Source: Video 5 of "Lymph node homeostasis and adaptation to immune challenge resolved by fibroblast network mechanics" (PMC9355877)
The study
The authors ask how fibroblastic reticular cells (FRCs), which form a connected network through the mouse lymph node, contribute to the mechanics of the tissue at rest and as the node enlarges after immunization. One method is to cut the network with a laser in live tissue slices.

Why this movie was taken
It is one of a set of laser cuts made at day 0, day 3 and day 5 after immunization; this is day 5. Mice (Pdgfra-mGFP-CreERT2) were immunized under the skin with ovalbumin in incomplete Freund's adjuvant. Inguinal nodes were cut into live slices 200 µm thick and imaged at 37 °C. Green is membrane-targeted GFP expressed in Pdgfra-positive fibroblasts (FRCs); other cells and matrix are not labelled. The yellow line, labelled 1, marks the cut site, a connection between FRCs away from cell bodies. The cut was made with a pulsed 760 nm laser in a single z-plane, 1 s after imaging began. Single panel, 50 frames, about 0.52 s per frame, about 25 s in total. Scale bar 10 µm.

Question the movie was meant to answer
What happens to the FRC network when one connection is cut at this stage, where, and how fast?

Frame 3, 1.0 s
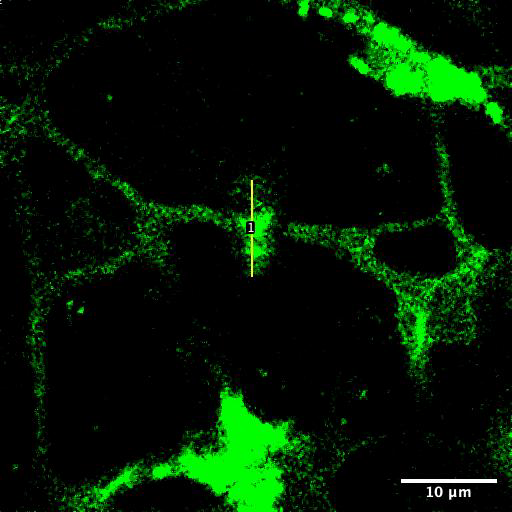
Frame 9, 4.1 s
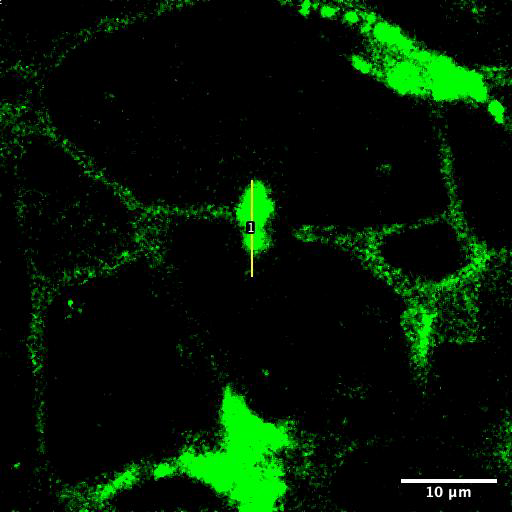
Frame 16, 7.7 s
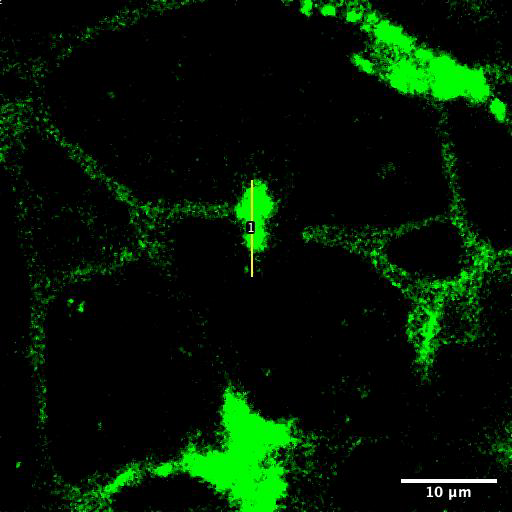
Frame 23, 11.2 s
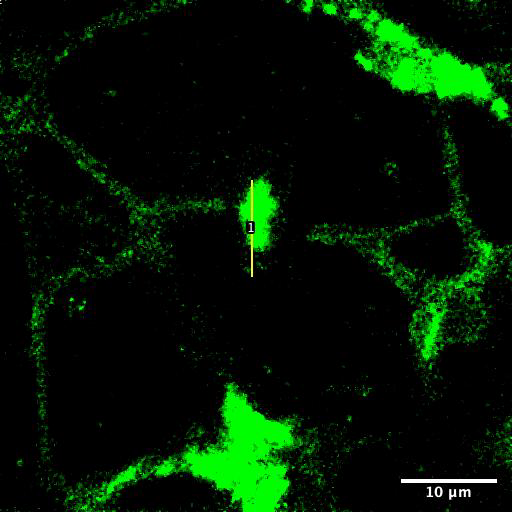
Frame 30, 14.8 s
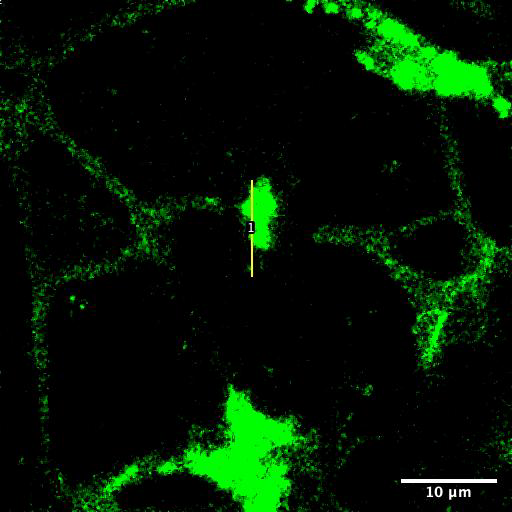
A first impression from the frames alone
The small gap changes shape at nearly constant area during creep, as if filled by an incompressible body. Seen (dimensions in the notes, treated as an ellipse): area was about 27 µm² before the cut, 31 µm² just after, then about 31-32 µm² while the oval went from 8.3 × 4.8 to 7.0 × 5.6 µm. It therefore opened by roughly 15% in the jump, then rounded without a clear area change. Inference: after the fast release, something inside may set the shape, for example a single lymphocyte, whose size would fit, recovering from a squeeze. FRC tension at day 5 might then deform cells held in small meshes. An ellipse estimate carries errors near the size of the initial change, and the third dimension is unknown.

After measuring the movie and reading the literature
Small network gap rounds after a nearby cut
In one movie, cutting one strand of a lymph node's fibroblast network made a small neighbouring gap open by about 16% and become rounder almost at once, then round slightly more at steady area, and the movie cannot show whether a cell inside the gap is responsible.

What is missing comes first: the gap's contents are unlabelled, there is one optical plane, and there is one such mesh in one movie. Cause cannot be tested here.

Fibroblastic reticular cells form a tensed net around packed lymphocytes. In this day 5 movie a strand is cut; the fork on its right contains a small dark opening. The first reader judged that it grew about 15% at the cut, then rounded at constant area, and suggested that an incompressible body, perhaps a lymphocyte, sets its shape.

The observation holds for this one mesh. Outlined relative to each frame's rim brightness, area rises from 35.6 to 41.3 µm2 by frames 4-9 (16%, range 15-18%) and is then flat (ratio 0.983, 0.949-1.010). Aspect ratio falls from 2.1 to 1.5, about 70% of the whole fall being in one frame, then by a further tenth or so, most of it by about 8 s. Imposed area changes were recovered; simulated bleaching cannot make the shape change, but could bias the plateau upward by up to 6%.

The interpretation stays open, and the evidence is divided. At the step, area changes by 16% while wall length in averaged images changes by about 1%, or 2-4.5% in single frames. That suits a roughly fixed-length wall losing the pull on one corner, and needs no filling. In creep, however, a fixed-length wall should gain about 3% area, and it does not: this leans toward constant area, as the first reader said. Wall length is also flat within error, so the lean is weak. I had also read a corner growing toward the upright strand in creep; measured radii show it forms at the step and recedes slightly afterwards.

A lymphocyte may well be present: stained sections show gaps full of T cells. But isolated human T cells round up over 1-2 minutes (PMC10225623), slower than most of the change here, and the interior is near-black, as in a large mesh. Sliding of a 3D mesh through the plane could also make the area step.

None of five other cut movies has an equivalent mesh. Four of five comparison meshes also kept roughly constant area, one did not, so flat area is a weak signature. The source shows this field in Fig. 2f but plots only recoil. PMC9355878 reports repositioning of adjacent network after cuts; only the single-mesh measurement is new. Redistributed network tension is my preferred account, at about even odds.

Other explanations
1. A lymphocyte in the gap sets its shape during creep, about 25%. FOR: T cells pack the gaps in stained tissue (Fig. 1b); equal-area diameter is about 7 µm; creep fits constant area slightly better than constant perimeter. AGAINST: cross-section rises about 16% when shape changes most, so a strict fixed-area body fails for the step (a 3D body could still do this); about 70% of the shape change falls within one frame, whereas human naive T cells take 1-2 min to round up after aspiration at room temperature, though elastic release could be faster; the interior is near zero on the display (0.3-1.1 versus 0.2-0.3 of 255 in a large mesh), so contents are invisible. That a cell is present is likely from packing, but inferred.

2. The optical section slides to another level of a 3D mesh, about 20%. FOR: one z-plane; reference regions drift about 1 µm by the end; a change of level could make the area step. AGAINST: oval, fork and the neighbouring outline stay recognisable. Untestable without z-stacks.

3. Bleaching or threshold artefact, about 5%. Rejected for step and shape change (rim brightness unchanged in frame 3); could bias the plateau upward by up to about 6%.

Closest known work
Nearest opened: PMC9355878 (passages). In vivo laser cuts of the same network in swollen nodes: immediate recoil 'followed by a local repositioning of the adjacent network', with lymphocyte trapping as outward force. Same two-step response; differs in that the passages seen do not follow one mesh's area or shape.
PMC9355877 (source, opened by keyword): same movie; network recoil only.
PMC10225623 (passages): isolated human T cells behave as viscous drops and recover over 1-2 min at room temperature; not in tissue.
PMC6302072, PMC10366990, PMC4775222: abstract openings only, laser release of tension in fly tissue; not opened.
Left as new: area, shape and perimeter over time for a single small mesh (n = 1).

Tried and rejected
Flood-fill thresholds leaked. Polar contours cut off the left wedge and jumped in frames 3-7. The ridge contour was unstable as an area, 55-68 µm2. Automatic tracking in other movies leaked; fixed markers replaced it. The strand-end track jumped, so its fit is unused. My own idea of a corner growing toward the upright strand in creep was refuted by radii. A fixed-length wall through both phases is not supported for creep: the warp test shows the method can separate it from constant area, and the data lean to constant area. Circularity gives no decision: 0.994 (0.962-1.047) in creep against about 1.03 predicted by either warp.

